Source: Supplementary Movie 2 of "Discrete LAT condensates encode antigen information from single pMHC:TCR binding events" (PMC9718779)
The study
The authors place living primary mouse T cells on a glass-supported lipid bilayer that stands in for an antigen-presenting cell. The bilayer carries the adhesion protein ICAM-1 and peptide-MHC (pMHC), the ligand of the T cell receptor. They film LAT, a membrane-anchored signalling scaffold downstream of the receptor, at the contact between cell and bilayer.

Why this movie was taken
It is the high-antigen example in a comparison of pMHC densities. One CD4+ T cell with the transgenic AND receptor, expressing LAT-eGFP, is deposited on a bilayer with 15.9 molecules per µm² of the agonist MCC pMHC, plus ICAM-1. Single panel, TIRF at 37 °C, so only fluorescence close to the bilayer is seen. False colour runs from dark purple (low LAT-eGFP signal) to yellow (high); brightness scaling between frames is not stated. pMHC is not shown. The printed clock runs from 2 to 427 s over 200 frames, about 2 s apart on average; its zero point is not stated. Scale bar 3 µm.

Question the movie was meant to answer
How is LAT distributed at the contact at this antigen density, and how, if at all, does this change over time?

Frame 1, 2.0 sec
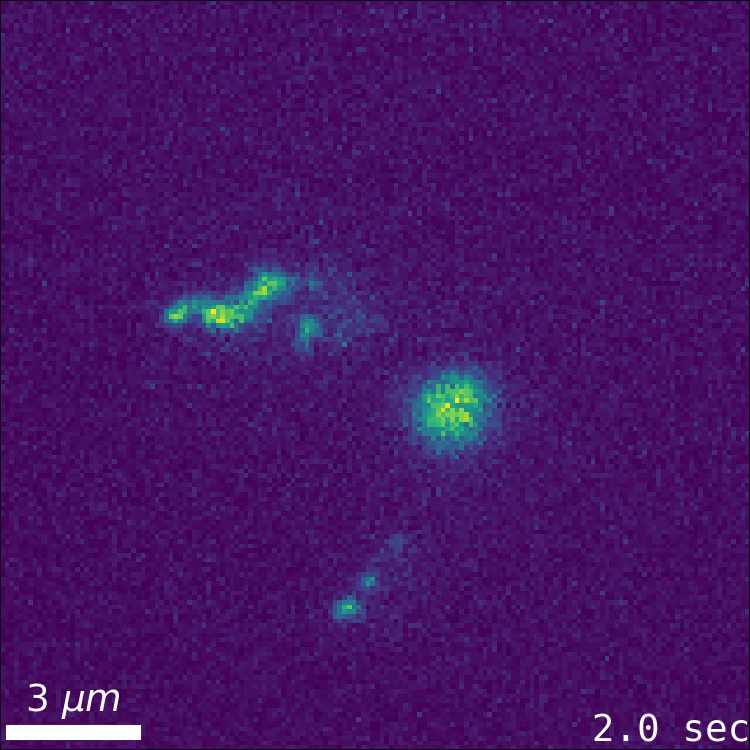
The T cell is just touching down on its surrogate antigen-presenting surface, meeting it at a few separate points rather than across a continuous contact. ICAM-1 on the bilayer binds the integrin LFA-1 and helps the cell adhere and spread, while MCC pMHC engages the AND receptor. From other work, bound receptors are phosphorylated by Lck and recruit ZAP-70, which phosphorylates LAT's cytoplasmic tail. Grb2, SOS and PLCγ1 then dock on LAT and can crosslink it into condensates that feed the Ras and calcium pathways. At 15.9 agonists per µm², many receptors should be engaged nearly together, and the experiment asks how LAT is arranged under that load and whether the arrangement changes.

For now, LAT-eGFP lights up a rounded patch nearly 2 µm across, a ridge almost 3 µm long and a few submicrometre spots, spread over a distance plausible for one cell's underside. These are probably ruffles, microvilli or a bulge of membrane reaching the bilayer first. TIRF shows LAT only where membrane lies close, so these patches cannot yet be read as signalling clusters; the dark gaps are most likely membrane still out of range. pMHC and LAT phosphorylation are not shown, so triggering cannot be judged.

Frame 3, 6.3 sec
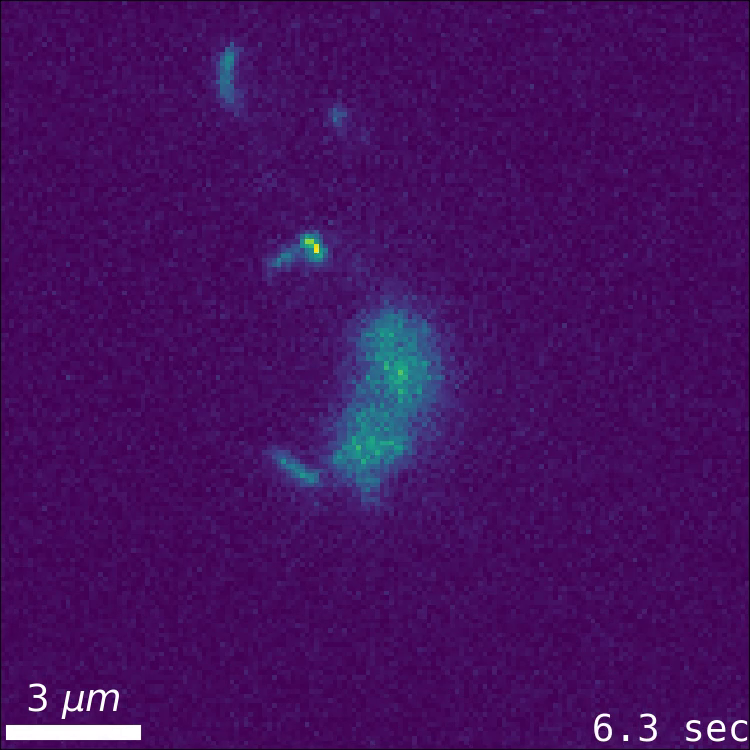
The T cell is bringing more of its underside within reach of the bilayer, but it has not anchored yet. The rounded patch broadens by 4.2 s, joined by fainter LAT-eGFP to the ridge and spots on either side. By 6.3 s it is an elongated contact just over 4 µm long, and the bridge to the ridge has nearly gone. The patch's original outer margin has also left TIRF range as the contact shifts by about a micrometre. Thin contacts around it shrink, shift or appear, including a streak several micrometres beyond the ridge. The cell is probably rocking or sliding while ruffles and projections probe the bilayer, with LFA-1 adhesion not yet holding any area firmly.

Within the broad contact, LAT is fairly even, with no convincing separate clusters. The brightest spot sits on the shrinking ridge and could be folded membrane as easily as concentrated LAT. Scaling is unknown, so the patch's dimmer look need not mean LAT loss.

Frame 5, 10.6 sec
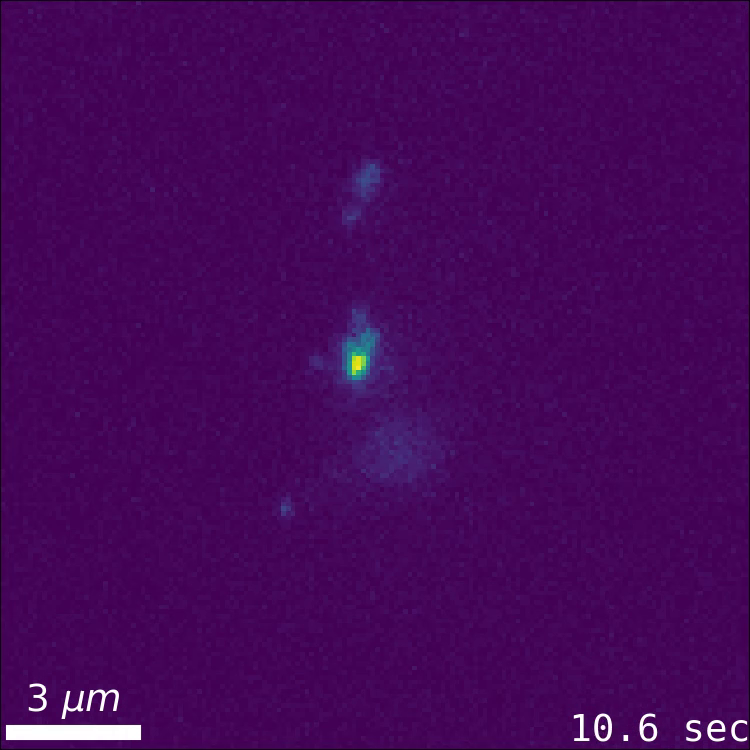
The T cell is losing its broad foothold rather than building on it, so the spreading at 6.3 s was a passing touch, not the start of stable adhesion. The elongated contact shortens to about 3 µm by 8.5 s, and by 10.6 s only a faint, diffuse patch about 2 µm across remains. The display range has probably stretched to fit a brighter peak, which exaggerates the fading, but the patch has clearly fallen relative to the ridge. Most of that membrane has probably lifted toward the edge of TIRF range.

The ridge's bright LAT-eGFP spot meanwhile travels nearly 3 µm, about 0.6 µm/s, and the outlying contact beyond it appears to shift the same way. In another T cell study on bilayers, the actin flow that carries receptor clusters averaged about 0.09 µm/s, with rare values up to 0.36 µm/s [PMC2912367], well below this. The whole loosely held cell is therefore probably drifting or turning, with the spot a fold or projection pressed to the bilayer. Local LAT enrichment there cannot be excluded.

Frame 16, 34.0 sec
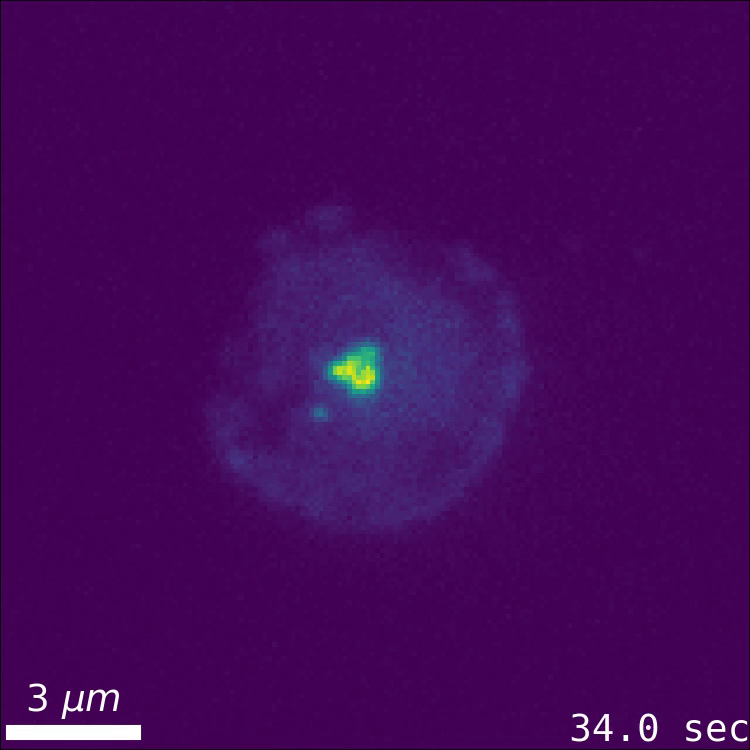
The T cell has stopped wandering and is now spreading actively on the bilayer. Until about 25 s its LAT-rich spot shuttles up to 2 to 3 µm between frames and its other contacts keep regrouping; between 23 and 26 s the spot and a contact about 6 µm away jump the same way, so the whole cell was probably still rocking or sliding without grip. Faint membrane then fans out around the spot, as a crescent by 29.7 s and a nearly round contact about 7 µm across by 34 s, while the spot slows and the distant contacts vanish. That edge speed, roughly 0.3 µm/s, suits actin-driven spreading locked down by LFA-1, probably boosted by receptor triggering.

LAT in the new contact is mostly diffuse, slightly stronger along parts of the rim. The spot grows into a lobed patch about 1 µm wide, with one small punctum beside it. Because a bright spot is present in every frame since before spreading, a durable LAT-rich structure, such as a uropod or vesicle pool, now fits better than a passing fold. Its identity across the large jumps is inferred, though, and early receptor-driven LAT condensation at this first foothold is a third possibility. Its brightness may hide dim new clusters.

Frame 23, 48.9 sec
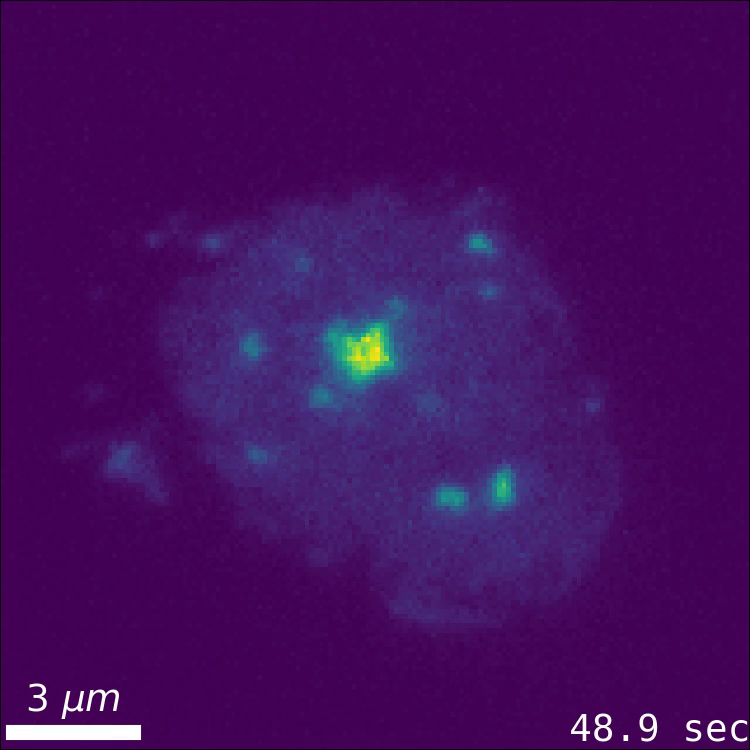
The T cell is now gathering LAT into discrete clusters while it is still spreading, the first pattern here that fits receptor-driven condensation. The contact grows from about 7 µm across to roughly 12 µm on its long axis, with fairly uniform diffuse LAT-eGFP beneath. Faint puncta at its edge by 38 to 40 s brighten into two prominent clusters, and by 48.9 s about ten puncta are scattered across the contact. They intensify while surrounding LAT stays dim, so local recruitment explains them better than closer membrane. Probably clustered engaged receptors keep LAT phosphorylated there, letting Grb2 and SOS crosslink it, though neither pMHC nor phosphorylation is shown.

The two prominent clusters move inward as the edge advances past them, the outer one covering about 1.3 µm in 8.6 s and slowing to roughly 0.1 µm/s, as expected if actin retrograde flow drags them. The central patch stays put and enlarges modestly; having preceded these clusters, it still looks more like a LAT-rich pool than their accumulated product.

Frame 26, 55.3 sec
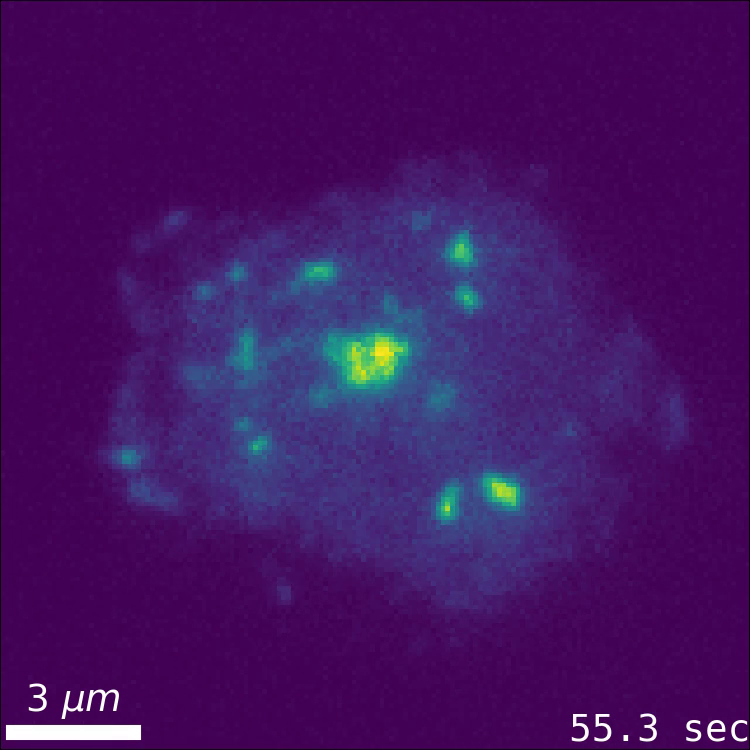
The T cell is starting new LAT clusters in freshly formed contact while holding LAT in those it already has. By 55.3 s about fifteen puncta are visible, and the two prominent clusters have come much closer to the central patch in brightness. This is mainly the patch falling behind: since 48.9 s it drops from about nine to seven times the surrounding diffuse LAT, whereas the two clusters stay near five to six times. Capture of phosphorylated LAT in them therefore probably just keeps pace with its loss, while the patch may be shedding LAT or leaving TIRF range.

The front still advances on two opposite sides, absorbing the formerly isolated contact and widening the footprint to nearly 13 µm, but the flank beyond the prominent clusters has stalled. Broken arcs at the rim are probably ruffles touching and lifting.

Several peripheral clusters drift inward at roughly 0.06 to 0.16 µm/s, consistent with actin retrograde flow, whereas the two prominent ones now barely move. Flow may be weaker there, or their coupling to actin looser. None has been seen fusing with the central patch, so its slight broadening still cannot be credited to delivered clusters.

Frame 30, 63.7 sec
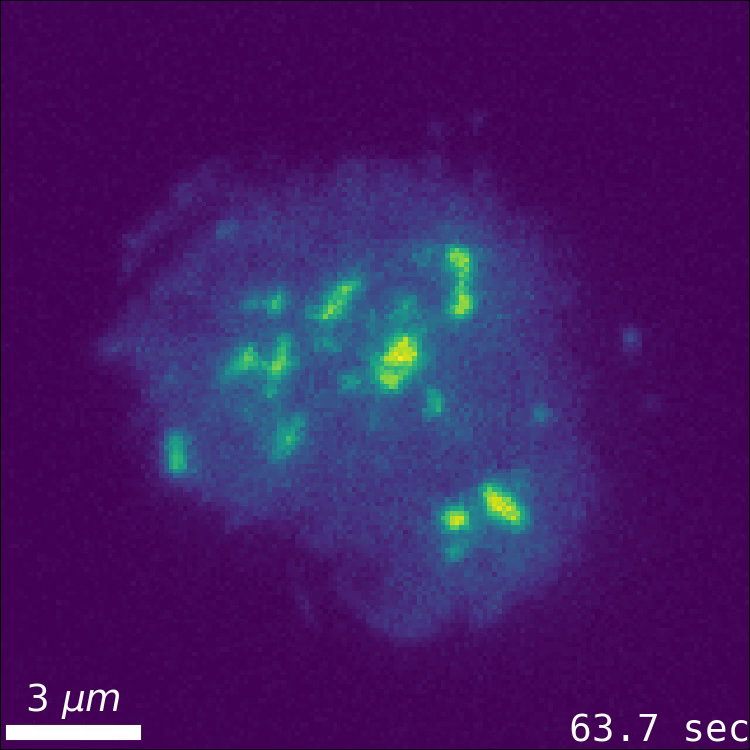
The T cell has largely stopped enlarging its contact and is pulling LAT clusters inward. Its footprint shortens by about 1 µm along the long axis as two opposite flanks lose their outer fringe, but widens across it where the margin beyond the prominent clusters advances, so its area hardly changes. Ruffles on the losing flanks probably failed to adhere and lifted off.

On the flank opposite the prominent clusters, several clusters move inward together at roughly 0.08 to 0.13 µm/s while elongating and gaining on the central patch. This coherent motion again suits actin retrograde flow, though slight drift of the whole cell could contribute. A pair of clusters elsewhere becomes joined by a LAT-rich bridge, perhaps coalescence beginning; the prominent clusters hardly move.

The central patch loses about a third of its area, ending near 1.4 by 0.9 µm, shifts some 0.6 µm and falls from about seven to five times the diffuse LAT level, no brighter than the prominent clusters. It is therefore not yet accumulating delivered clusters; a vesicle pool or fold could be withdrawing from the bilayer, or LAT dispersing. Whether it feeds the clusters cannot be told.

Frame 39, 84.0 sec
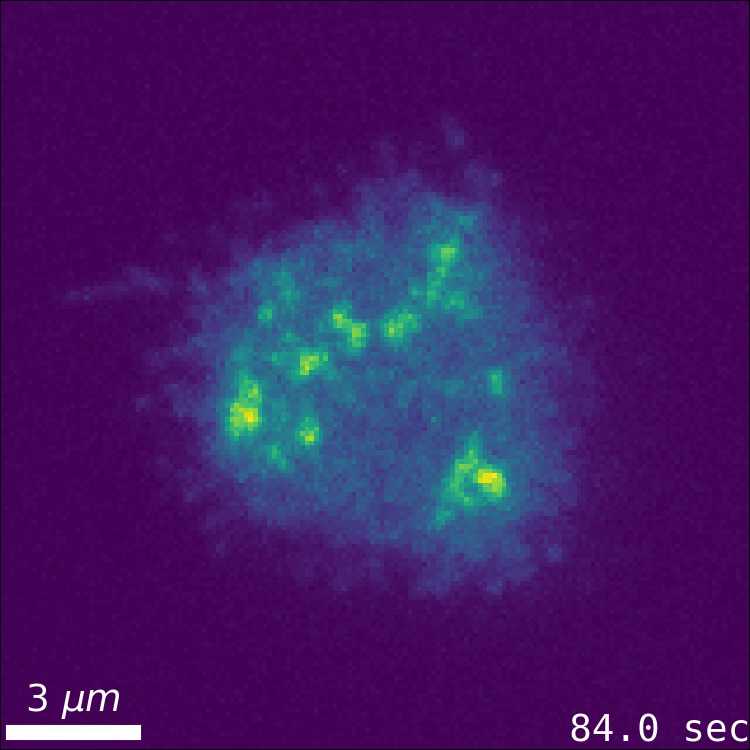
The T cell is contracting its contact and drawing LAT clusters into a line rather than gathering them into a centre. The footprint shrinks from about 11 to 9 µm, mostly by 75 s, leaving a ragged margin with small spikes. A thin process that later appears beyond it could be a filopodium or a retraction fibre. Actomyosin tension may now outweigh protrusion.

The outlying peripheral cluster moves inward about 1 µm by 70 s (0.16 µm/s), nearly stalls, then apparently joins a neighbour. The two prominent clusters connect into one irregular patch. The earlier bridged pair stretches into a streak, and by 84 s its fading remains, the shrunken central patch and clusters on the opposite flank lie along one beaded line about 6 µm long. Tension along an actin structure could align them. Such joining and stretching suggests deformable assemblies, with LAT probably exchanging and crosslinks being strained by actin.

The central patch is now just one bead of this line, weakening my idea of a durable pool; dispersal or withdrawal from TIRF range both remain possible. Clusters stand out less, the merged prominent patch falling from about five to four times the diffuse LAT level. They may be shedding LAT, or diffuse LAT may be rising through added membrane LAT or closer apposition. Signalling strength cannot be inferred.

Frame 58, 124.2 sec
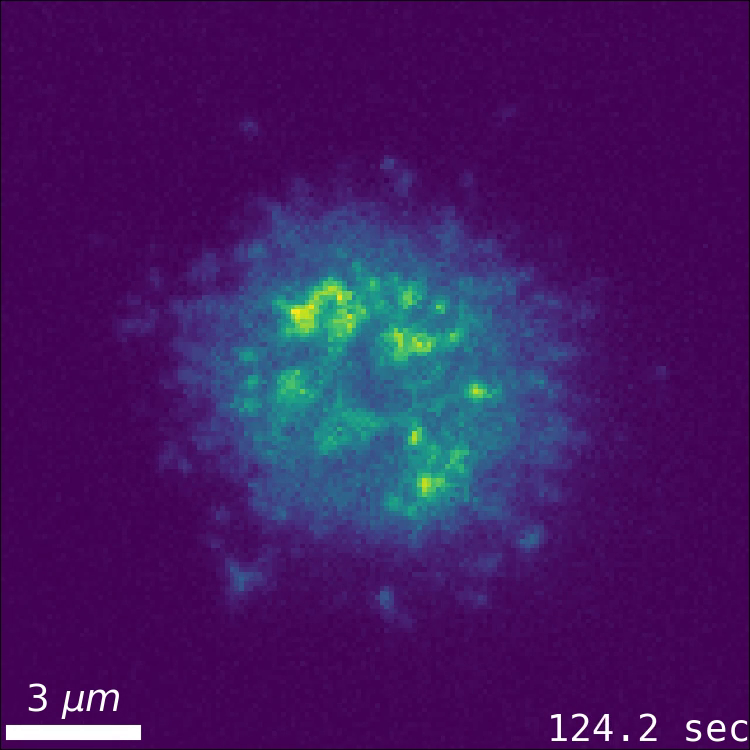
The T cell is reshuffling LAT among changing assemblies rather than delivering it to one lasting centre. The beaded line across the contact breaks up by about 102 s, leaving beads around an almost cluster-free middle by 111.5 s. The irregular patch near the margin bends into an arc by about 97 s, stretches into a bar and breaks into beads by 111.5 s, then becomes a looser group farther inward. The strong cluster on the opposite flank splits and fades, while neighbouring puncta elsewhere gather into a curved patch nearly 2 µm long. Actin-driven shear and inward transport probably deform weakly crosslinked LAT, while phosphorylation and Grb2–SOS binding rebuild assemblies elsewhere. Local dephosphorylation, membrane lifting or LAT internalisation could also explain the losses.

Contraction is no longer steady: the contact reaches about 8 µm near 105 s, then extends a ragged, dimmer fringe, suggesting renewed protrusion with intermittent adhesion. By 124.2 s the clusters and brighter diffuse LAT occupy the interior, consistent with partial inward sorting, but no compact central accumulation has formed.

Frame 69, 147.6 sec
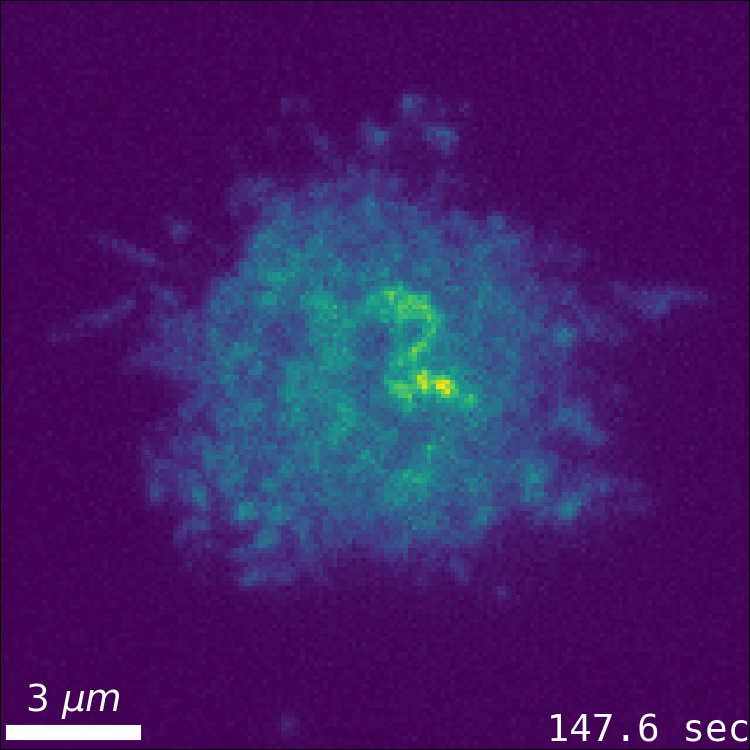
The T cell is losing most of its separate LAT clusters while keeping its contact, and LAT enrichment narrows to one winding ribbon about 1 µm from the middle. The arc-shaped cluster shrinks to a spot by 139 s, then blurs into diffuse LAT; the cluster on the opposite flank briefly forms a bar, then fades nearly in place. Neither visibly reaches the ribbon, which neighbouring clusters build by linking up as one drifts inward about 0.7 µm, at only 0.03 µm/s. Since diffuse LAT-eGFP persists around the fading clusters, membrane lifting is unlikely. Dephosphorylation or loss of Grb2–SOS crosslinks probably lets LAT disperse, though internalisation could contribute. The ribbon may be fused condensate or LAT-rich membrane folds.

Meanwhile the T cell protrudes again: its main contact widens to about 10 µm, and thin processes up to 2 µm long extend into new territory, favouring filopodia or ruffles over retraction fibres. Faint puncta along this margin could be new clusters or just touching membrane.

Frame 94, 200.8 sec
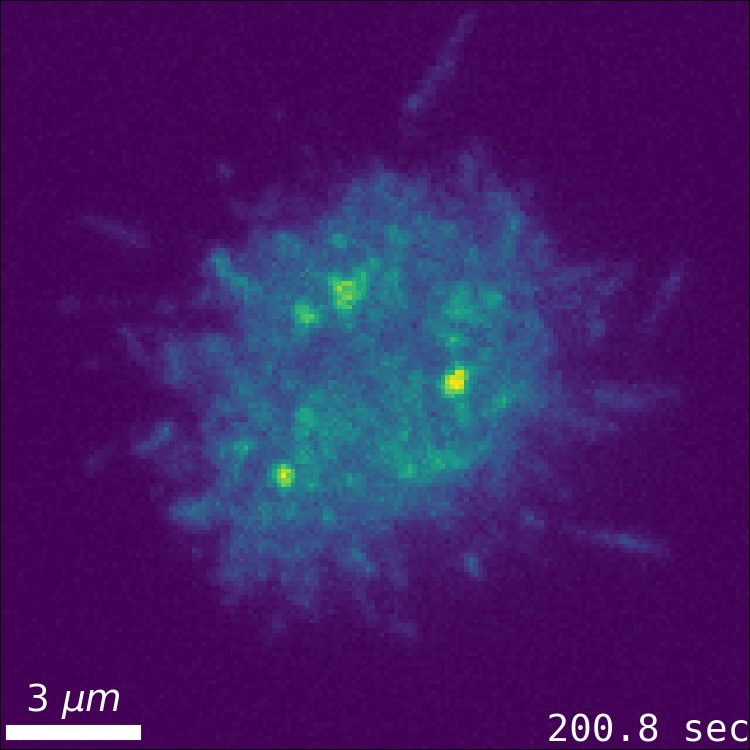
The T cell dismantles its LAT ribbon and starts clusters elsewhere, so enrichment returns to several separate sites instead of maturing into a centre. The ribbon's inner curve blurs by 156 s, leaving a bar; puncta then appear across the contact. Near the old bar, a beaded line forms and shortens into one spot about 0.5 µm wide by 200.8 s, through either bead fusion or loss of its ends. This breaking and reforming favours deformable LAT condensates over a lasting membrane fold, contrary to my equal weighting earlier.

A second group arises outside the ribbon and compacts nearly in place; a third spot brightens sharply within about 9 s. These sites lie roughly 2 to 3 µm from the middle with no net inward movement, suggesting local LAT capture and turnover now outweigh actin transport.

Meanwhile the margin carries thin, straight processes up to 2.6 µm long. One stays put as nearby membrane withdraws, so some may be adherent retraction fibres, others filopodia.

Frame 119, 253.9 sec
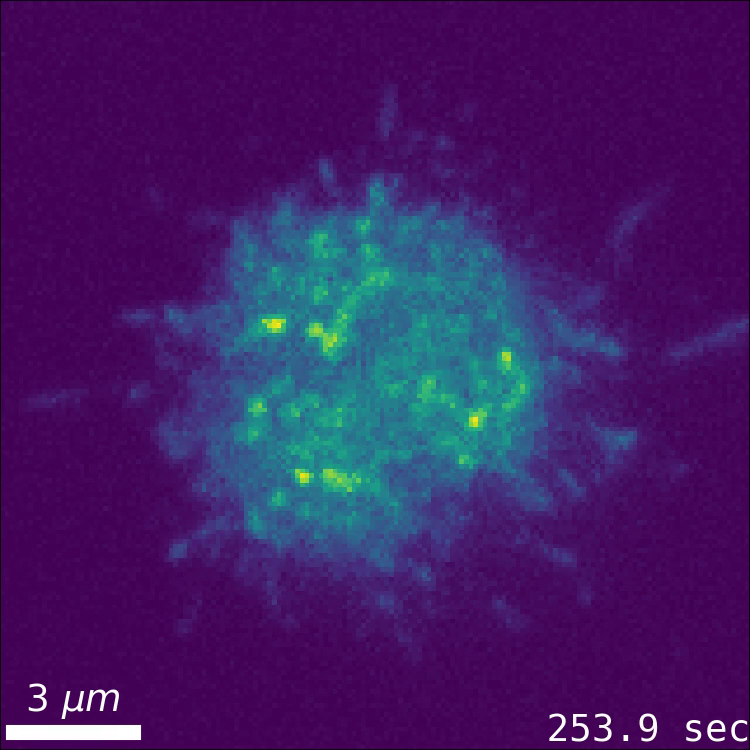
The T cell keeps cycling LAT between short-lived lines and spots, still without building a stable centre. The compact group near the ribbon's former site loosens by 209 s. A diffuse streak over 3 µm long crosses this region by 217.8 s, beads along its length by 228.4 s, then shrinks to one bright spot by 245.4 s. By 253.9 s a bent line and a separate spot occupy the area. Phosphorylated LAT probably condenses and disperses repeatedly along a local actin structure. Because linear forms recur here, I discounted membrane folding too readily in the previous note; a ruffle could hold or guide LAT.

The brightest earlier spot drifts inward only about 0.03 µm/s, then fades nearly in place after 217.8 s as its neighbour brightens, so turnover again outpaces transport. By 253.9 s, clusters sit mainly around a cluster-poor middle.

One flank briefly withdraws near 228 s and then re-extends, while thin processes still surround the contact, so the cell remains adherent but mobile at its edge.

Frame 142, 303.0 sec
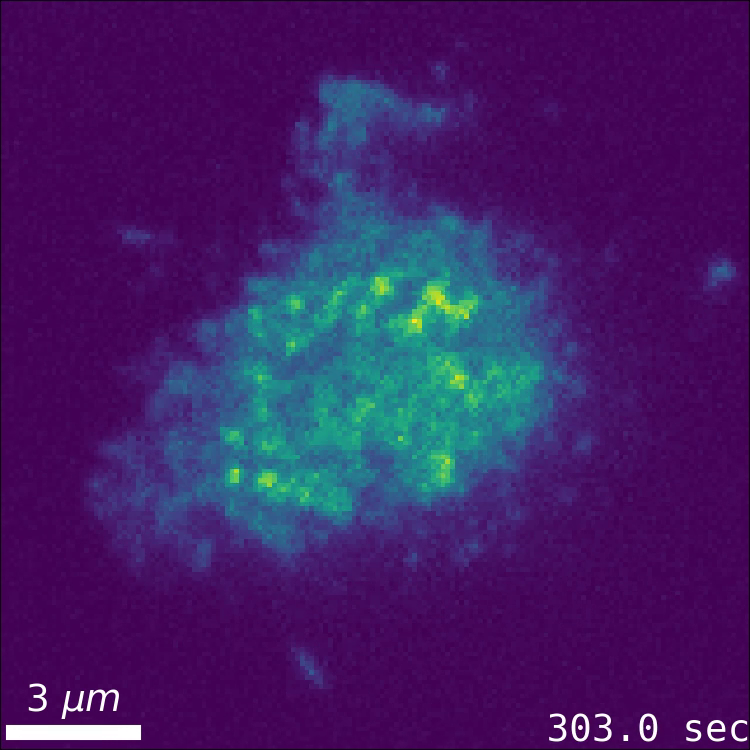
The T cell keeps its LAT clusters in a loose ring, then abruptly changes shape without forming a stable LAT centre. One LAT cluster stays within about 0.3 µm of the same place for 40 s while its short tail bends, fades and reforms, and it is faint by 303 s. So "short-lived" in my last note was too broad: this site probably persists by recapturing LAT, perhaps around anchored receptors.

On the opposite flank, clusters shift about 1 µm inward over 40 s, at most 0.03 µm/s if they are the same objects, becoming a bar by 294 s and a zigzag about 1.6 µm wide by 303 s. Condensate shear or membrane folding would both fit.

A broad flap near 262 s withdraws within 8 s, and the contact rounds up. Between 294 and 303 s, two LAT-poor lobes reach 2 to 3 µm outward while the flank between them recedes. This probably reflects uneven actin protrusion, perhaps beginning polarisation, though ruffles landing from above could contribute.

